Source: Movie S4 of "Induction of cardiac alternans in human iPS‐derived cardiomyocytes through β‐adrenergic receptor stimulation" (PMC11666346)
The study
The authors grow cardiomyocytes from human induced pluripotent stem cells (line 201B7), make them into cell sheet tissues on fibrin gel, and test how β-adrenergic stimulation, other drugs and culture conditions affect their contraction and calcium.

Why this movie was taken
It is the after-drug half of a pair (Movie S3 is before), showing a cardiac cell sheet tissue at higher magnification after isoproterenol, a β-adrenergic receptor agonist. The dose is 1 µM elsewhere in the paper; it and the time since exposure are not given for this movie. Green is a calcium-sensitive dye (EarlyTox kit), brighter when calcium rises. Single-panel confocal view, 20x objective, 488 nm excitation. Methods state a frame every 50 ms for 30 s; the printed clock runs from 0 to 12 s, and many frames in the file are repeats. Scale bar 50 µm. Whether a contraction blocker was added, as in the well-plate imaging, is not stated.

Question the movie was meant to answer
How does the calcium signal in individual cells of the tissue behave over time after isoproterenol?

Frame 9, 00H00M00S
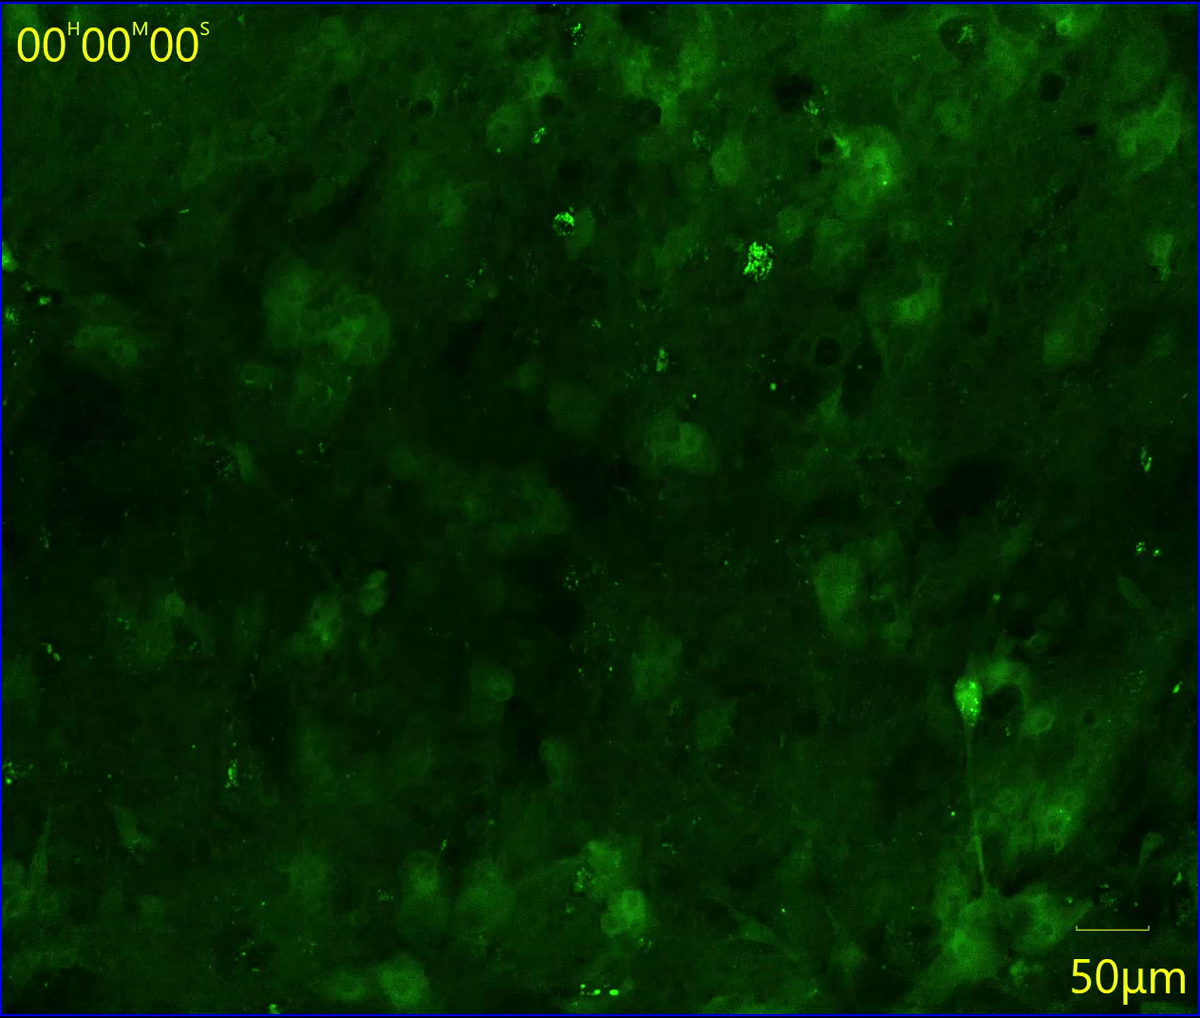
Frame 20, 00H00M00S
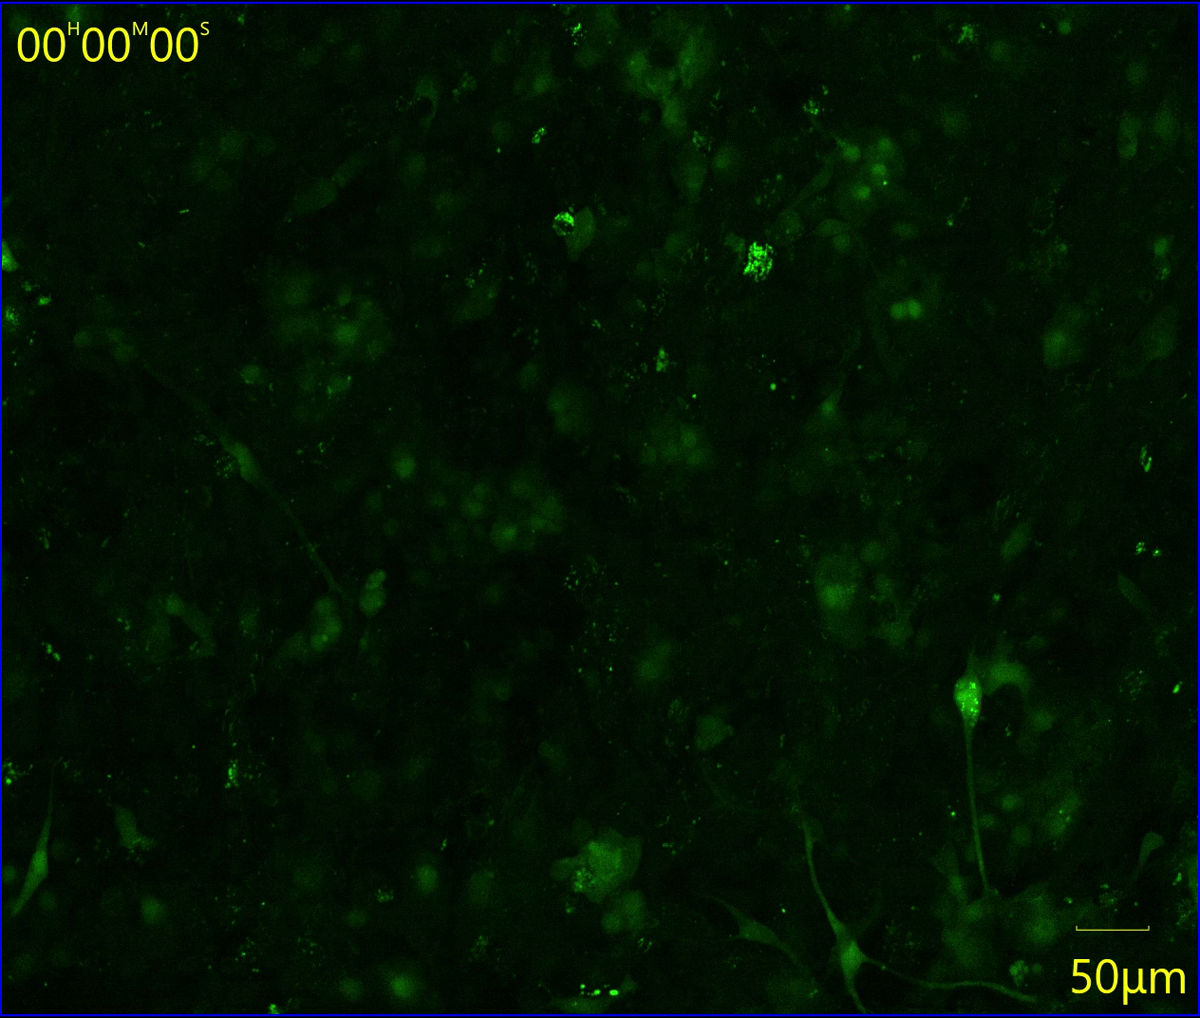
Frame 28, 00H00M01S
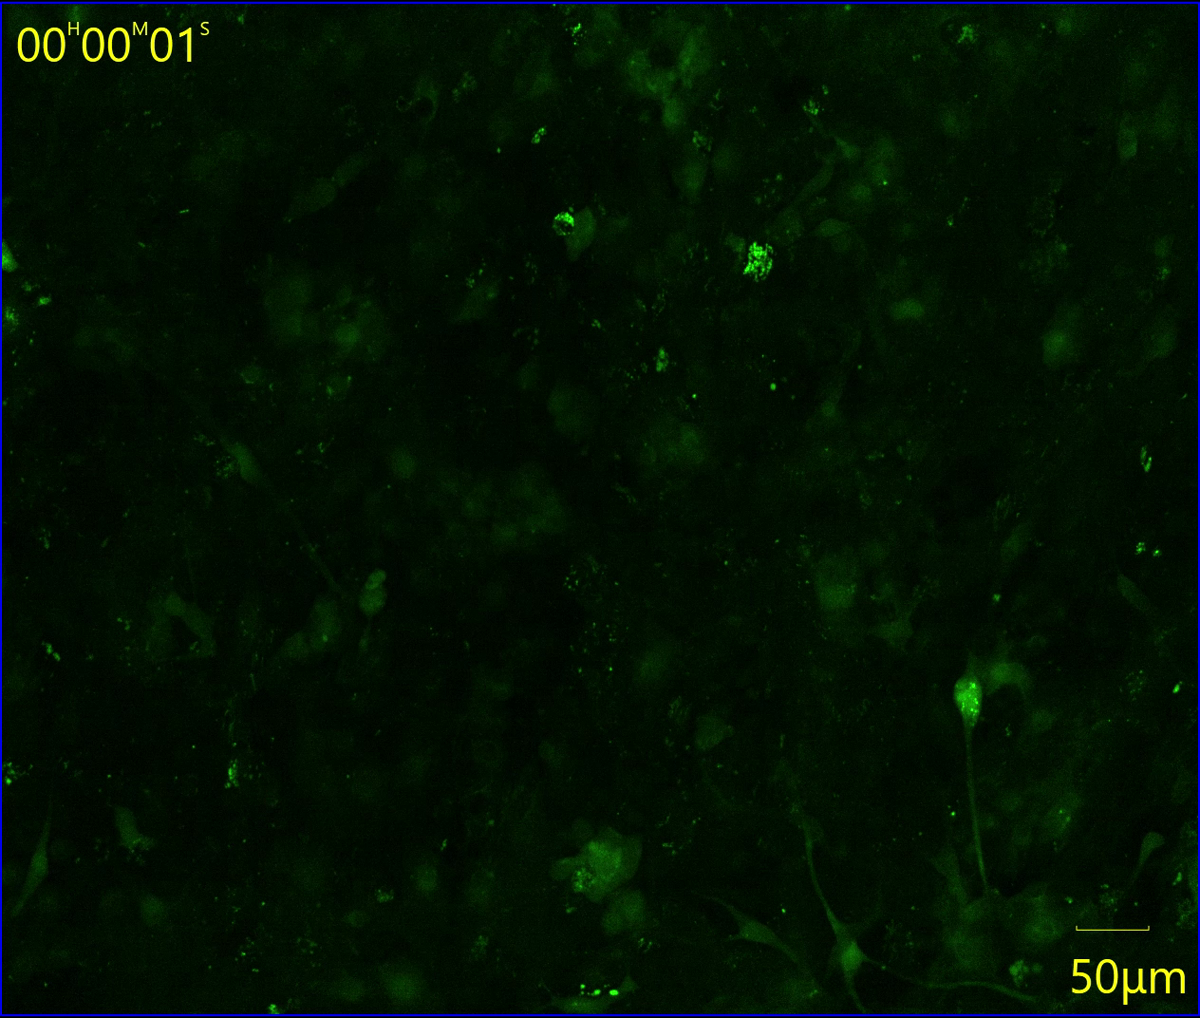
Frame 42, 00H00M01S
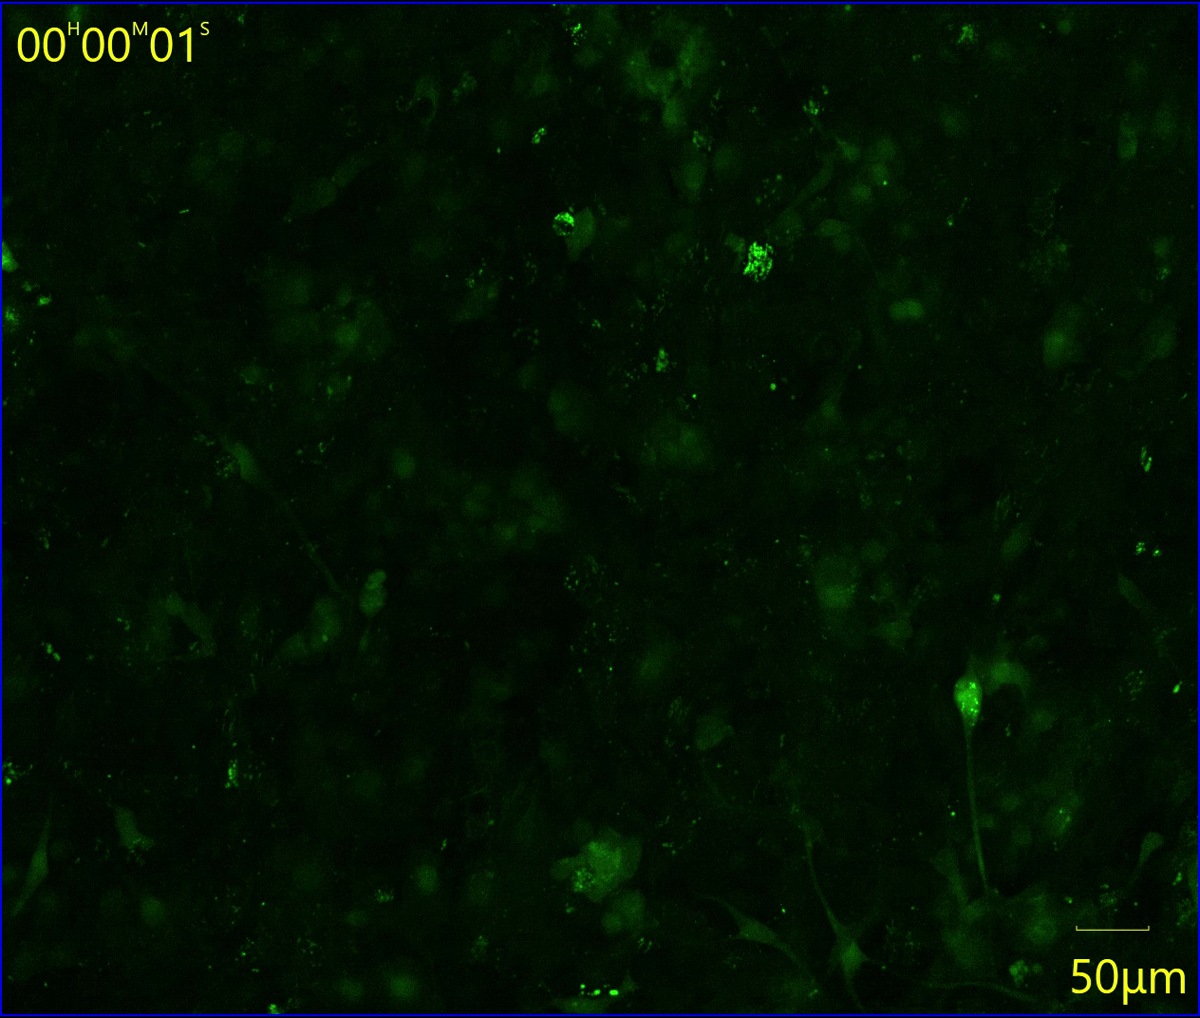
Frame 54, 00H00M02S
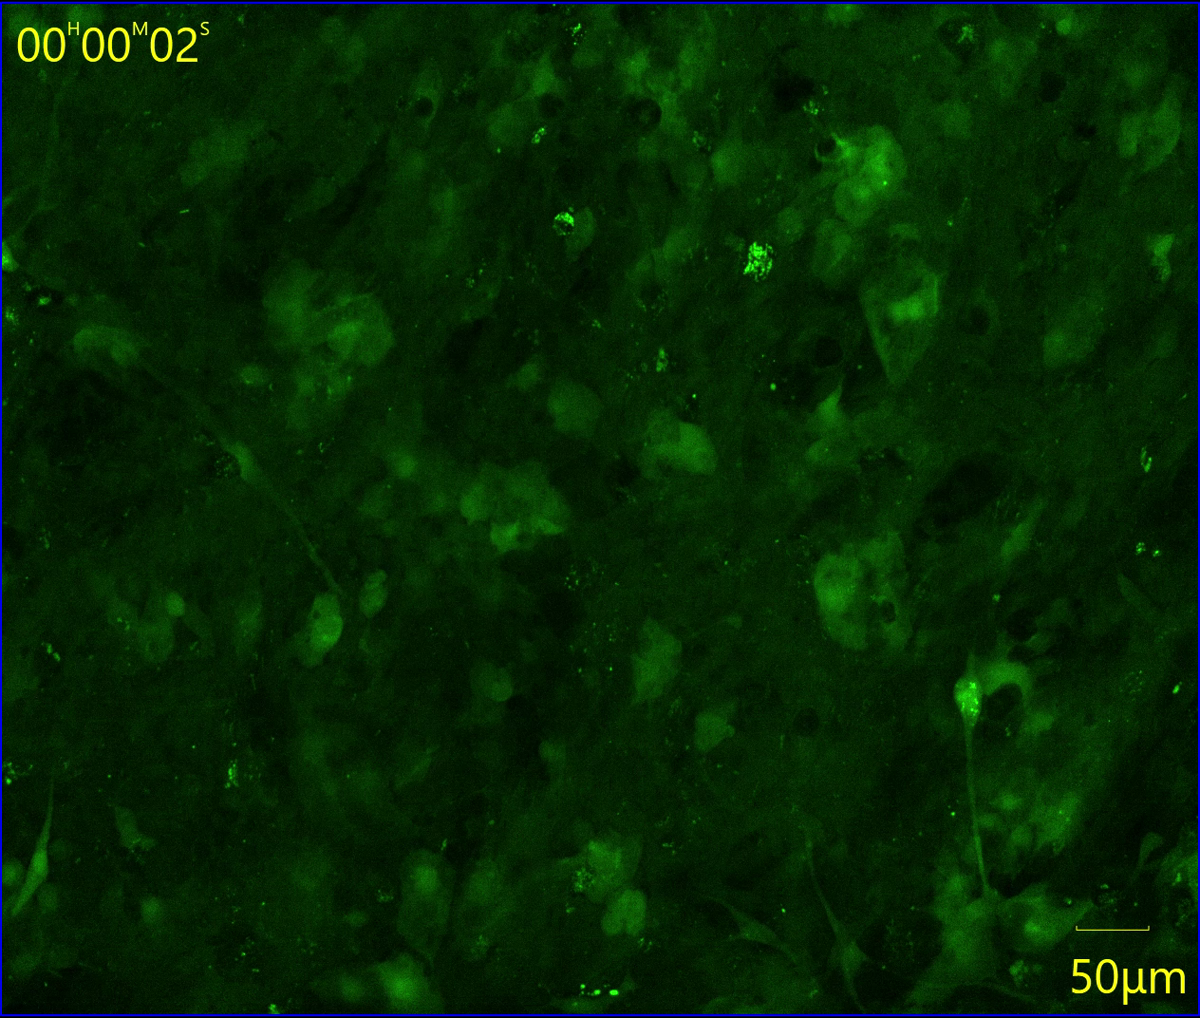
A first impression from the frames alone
The small beats follow the longer calcium diastole, so simple lack of recovery time does not explain alternans. From the notes' measurements, a tall beat starts about 0.98 s after a low beat lasting about 0.46 s, leaving roughly 0.52 s of low calcium. A low beat starts about 0.92 s after a tall beat lasting about 0.25 s, leaving roughly 0.67 s. The smaller release thus comes after more quiet time. This weakens the notes' suggestion that release is small because it had too little diastole. Inference: the sarcoplasmic reticulum may reload during the long plateau and lose calcium during the tall beat, so store content alternates. The longer transient after the longer diastole does fit ordinary action-potential-duration restitution. Refractoriness timed from release onset remains possible, because that interval is slightly shorter before low beats.

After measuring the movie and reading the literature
Weak calcium beats follow the longer rest
In one human stem-cell heart sheet given isoproterenol, every weak calcium beat (15 of 15) came after a longer low-calcium rest than any strong beat did, mainly because weak beats last longer and so shorten the rest before the next strong beat.

Untested first: the movie records neither voltage nor store calcium, and no beat was perturbed. It can exclude a timing explanation in one sheet; it cannot prove a mechanism. The one other calcium movie with alternans, S2, does not repeat the finding.

With isoproterenol the sheet alternates between tall, short and low, long calcium transients. Calcium stays low for 0.665 s before low beats and 0.522 s before tall ones, 15 intervals each without overlap. The order holds in 96 of 96 segmented cells at low calcium levels, but in 88 at 30% of the tall peak and 79 at half of each beat's own peak, levels near the low beat's plateau. Motion, saturation and repeated frames do not explain it.

The cause of the timing is plain. Low beats last 0.464 s, tall beats 0.256 s, whereas onset intervals are 0.921 s into low and 0.986 s into tall beats. The rest is what remains after a beat of alternating length. In S2, where beat lengths differ little, rest before low beats is if anything shorter. The shorter onset interval before low beats recurs in S2 with modest statistics. Sheet and well do not alternate before drug.

So, in this sheet, too little low-calcium time does not explain the small transients. Release-channel refractoriness is not weakened, since it runs from release; by that clock low beats have slightly less time and follow the larger release. Fixed-rate paced sheets alternate too, so the alternating onset interval is not required. Store content is untested: resting calcium is equal, and area per beat is near equal only on average, 0.84 to 1.23 between cells. Restitution fits by sign in S4 but not in S2, and beat-to-beat variation gives it no support.

I favour alternating release, with a small release leaving L-type current less inactivated and the plateau longer. That is inference, at even odds. Rabbit atrial cells show the same pairing of wide action potentials with small transients, the nearest known result opened.

The source paper partly has this. It reports slower relaxation of small contractions; its printed force traces show the longer gap before small waves, spontaneous (Fig. 7a) and paced (Fig. 5c,d). Its ivabradine experiment already argues against recovery time alone. What is new is the calcium timing, measured per cell, in one sheet. Simultaneous voltage and store imaging with an imposed early or late beat would separate the mechanisms.

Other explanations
1. Release-channel refractoriness timed from release. For: 65 ms less time since the previous onset and a larger previous release (96/96 cells). Against: it is only 7% of the cycle; sheets paced at a fixed 1.5 Hz alternate as well, so the alternating onset interval is not needed; alternans persists, though weaker, at 12 beats/min with ivabradine. As a contributor, 0.4; compatible with the lead.
2. Alternating store content (reader). For: thapsigargin and ryanodine abolish alternans. Against: nothing decisive; equal resting calcium and near-equal mean area do not measure the store, and area varies 0.84 to 1.23 by cell. As a contributor, 0.35.
3. Action-potential-duration restitution as driver. For: in S4 the longer rest precedes the longer beat. Against: two points are not a curve; S2 does not follow it; beat-to-beat rest does not predict duration in the restitution direction (rho -0.42, p=0.11; -0.19, p=0.50; a check, shared onset error may bias this negative); it does not by itself give a smaller release after a longer rest. 0.2.
4. Threshold, motion, saturation or splicing artefact: checks. The sign at low calcium levels is robust; at half peak it is not in every cell. 0.03.

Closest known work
Nearest: PMC10209431 (passages opened), rabbit atrial cells: wide action potentials accompany small calcium transients, narrow ones large, in most cells. At fixed pacing this implies a longer rest before the small transient (my inference). New here: human stem-cell sheet, spontaneous beating, measured calcium rest and onset intervals.
PMC11666346 (source, opened): same preparation; slower relaxation of small force waves; recovery time alone argued insufficient; rest visible in figures but not measured.
PMC6933003 (passages opened): rabbit heart, discordant voltage/calcium alternans attributed to negative coupling, removed by verapamil; drug-induced and ventricular.
PMC8144333 (passages opened): store imaging; release alternates before diastolic load does.
PMC3563653 (passages opened): model; store load or channel recovery can each drive alternans.
PMC8041714 (passages opened): canine cells, opposite sign (long action potentials with normal beats).
PMC12027441 (passages opened): links longer diastole to suppressed alternans.

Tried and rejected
Repeated or spliced frames in S4: none. Half-own-peak thresholds: order fails in 17 of 96 cells and 174 of 638 blocks. S2: rest before low is shorter, not longer, in medians at every threshold, mostly not significant (20%: p=0.17; 50%: p=0.004); its onset-interval order is p=0.04 at 20% and p=0.001 at 50%, not significant at 10%, and lost when 18 near-duplicate frames are deleted and time reindexed. Out-of-phase cells or another conduction path for low beats: not found. Within-type beat variation: no link of rest to amplitude; onset interval correlates negatively with duration (rho about -0.57, p=0.03 in both types), likely shared onset error because both use the same crossing. Equal area per beat as a conserved quantity: dropped. S5 timing: unusable.

